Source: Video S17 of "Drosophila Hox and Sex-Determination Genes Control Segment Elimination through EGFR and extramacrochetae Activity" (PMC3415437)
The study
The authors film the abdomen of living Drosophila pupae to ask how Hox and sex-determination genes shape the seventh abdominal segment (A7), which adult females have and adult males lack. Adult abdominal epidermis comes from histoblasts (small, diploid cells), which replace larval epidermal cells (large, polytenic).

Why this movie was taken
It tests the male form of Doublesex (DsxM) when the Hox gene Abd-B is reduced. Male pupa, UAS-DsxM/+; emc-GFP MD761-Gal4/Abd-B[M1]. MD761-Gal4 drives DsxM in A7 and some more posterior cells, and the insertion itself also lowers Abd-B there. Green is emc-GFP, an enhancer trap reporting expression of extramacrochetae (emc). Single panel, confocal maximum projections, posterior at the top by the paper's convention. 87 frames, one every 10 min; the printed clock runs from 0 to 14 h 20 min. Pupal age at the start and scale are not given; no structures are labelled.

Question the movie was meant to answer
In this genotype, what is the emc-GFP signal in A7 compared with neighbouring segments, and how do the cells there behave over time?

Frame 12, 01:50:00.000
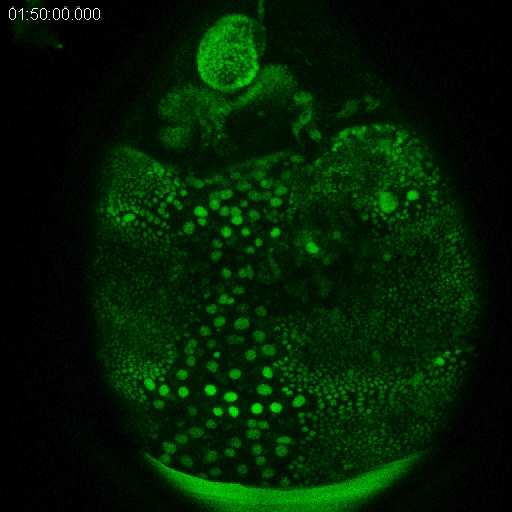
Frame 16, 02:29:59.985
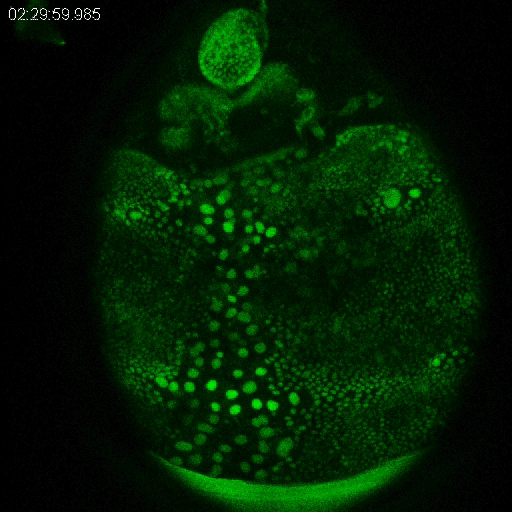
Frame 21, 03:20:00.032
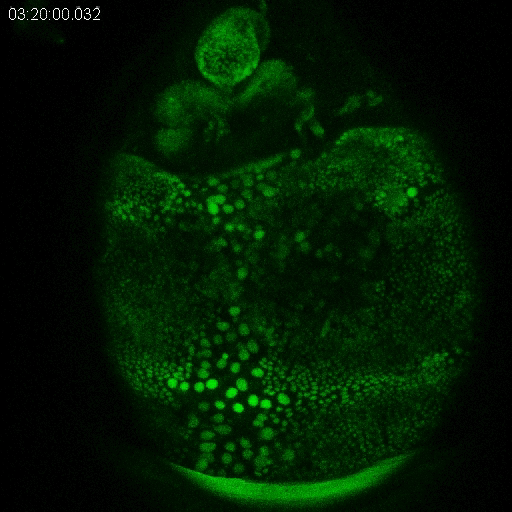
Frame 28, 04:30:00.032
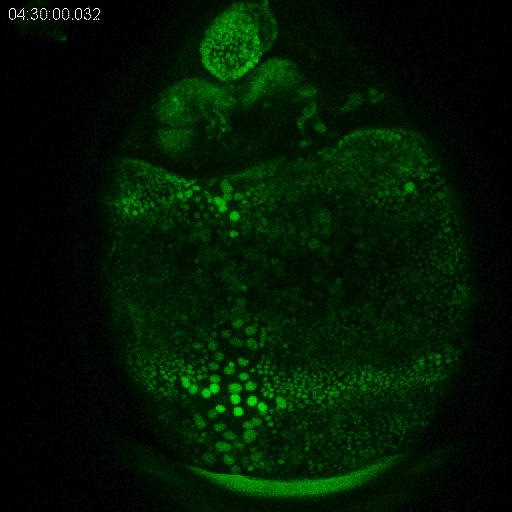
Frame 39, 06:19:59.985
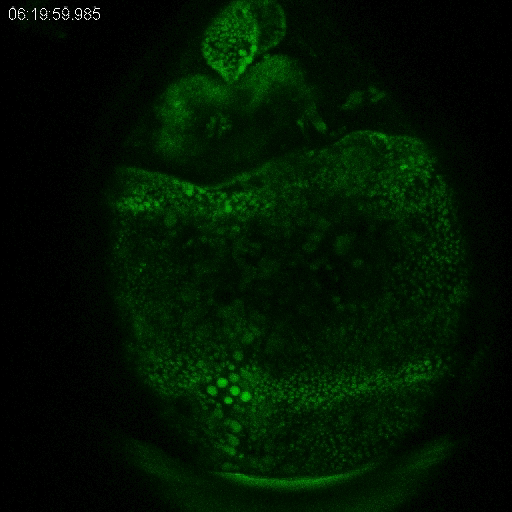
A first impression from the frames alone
A7 collapses to a strip on one side and stays broad on the other in the same animal. Frames show left A7 shortening along the body axis to a narrow strip, mostly before frame 61, while right A7 keeps its extent and dense nuclei. Both sides share one genotype, so a simple 'A7 retained' reading misses half the animal. Inference: DsxM with low Abd-B may sit near a threshold, so each side resolves on its own by elimination or retention. Tucking under the terminalia is the main rival. The LEC strip lies left of the body's centre, so the left flank is foreshortened, but a fixed tilt does not explain progressive shortening while A6 beside it lengthens.

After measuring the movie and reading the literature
Last belly segment shrinks on one side only
In one filmed male fly pupa the last belly segment shrank in view to a thin strip on one side while the outer part of the other side stayed broad, and the paper's own figure legend already says that some adult males of this make-up keep the segment on one side only.

What cannot be settled comes first. This movie is a projection of one animal with a nuclear reporter only. It has no sections, membrane marker or death marker, and the adult is not shown. Whether the left cells were removed or partly folded away, and whether each side decides on its own, is untested.

The shape change itself is clear. Both sides begin with a recognisable A7 of small histoblast nuclei. By the end, five of five left columns have shortened to 0.42 or less of their early length; one of six right columns has, the one beside the midline. The other medial right columns shorten to 0.66 and 0.72, so it is the lateral right A7 that persists, and the first reader's 'right keeps its extent' needs narrowing. Drift, splicing and fading do not explain this. S14, with the same reporter and driver plus Egfr, has none of eight columns below 0.60; S12 and S13 look even by eye. The genotype itself cannot be repeated.

Folding is the serious rival. Points followed by optical flow stay inside the narrowing left strip, with acceptable return error for 14 of 15. Nuclear counts fall from 86 to 25 on the left, but when I artificially squashed the frame-12 left A7, counts fell and density stayed the same. Those two measures therefore do not separate loss from folding, and I withdraw them. Axial texture is wider than in the squashed control, mildly against folding; crosswise texture widens, which goes the other way. Right A6 also lost half its detected nuclei although the segment is kept.

The source paper supplies the strongest support. Without DsxM, MD761-Gal4/Abd-B[M1] males have a large A7 (Figs 1C and S3N). With DsxM, five of nine males were almost completely rescued and four of nine kept a small A7, 'sometimes in only one side' (Fig. 6U legend). Fig. 6V shows the lopsided A7 without comment, while the text calls movements in S17 normal. The one-sided outcome is thus in print; only the time course is extra.

A simple emc-level threshold is not supported. Early A7/A6 ratios are 1.83, 1.80, 1.57 on the collapsing side and 1.55, 1.79, 1.86 on the other, and later the kept side is the brighter. A left side that began smaller, or a right side that is merely late, remain possible. I judge the observation real, incomplete one-sided rescue the likeliest explanation at about 0.6, and the novelty low.

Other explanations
1. Left A7 folds or tilts out of view (about 0.25 as the main cause, raised after the control at). For: projection hides depth; two bright lines late on the left resemble a fold; counts and density cannot tell folding from loss; crosswise texture widens. Against: points do not exit past the edge; axial texture not narrowed.
2. Fixed mounting tilt alone (0.05). For: midline left of centre, left flank less seen. Against: progressive, while A6 stays near equal on both sides.
3. Right side only later, finishing after the film (0.3, overlaps with the best explanation). For: 3 of 3 medial right columns shorten. Against: the lateral right hardly shortens in the last 26 frames.
4. Right side damaged or abnormal (0.1). For: unusual large bright larval nuclei and a dark patch early. Against: continuous A6/A7 border and dense nuclei later.
5. Left A7 smaller from the start (0.3, can combine). For: 52-88 px left, 82-117 right at frame 1. Confounded by curvature.

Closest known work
PMC3415437, the source, is the nearest and the only paper opened: same genotype, adult A7 sometimes on one side only, and normal male A7 removed by extrusion. Left as new: the time course of the two sides diverging in one pupa. Abstracts only, not opened: PMC4207640 (abd-A and Abd-B in abdominal epithelia), PMC4538364, PMC8335404, PMC2672598 (histoblasts), PMC3160335 (Hox-dependent dsx in sex combs); none mentions one-sided A7 loss in the part shown. Six searches of titles and abstracts of open papers.

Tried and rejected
Nuclear density and counts as evidence against folding: rejected, since squashing frame 12 reproduces both. Simple edge picking on S14 failed, replaced by path tracing. Counts after frame 61 rejected for fading. A5/A6 line at x145-160 jumped and was not used. A6 lengthening as an argument against tilt dropped. emc-GFP level as predictor of the kept side gave no consistent early difference.

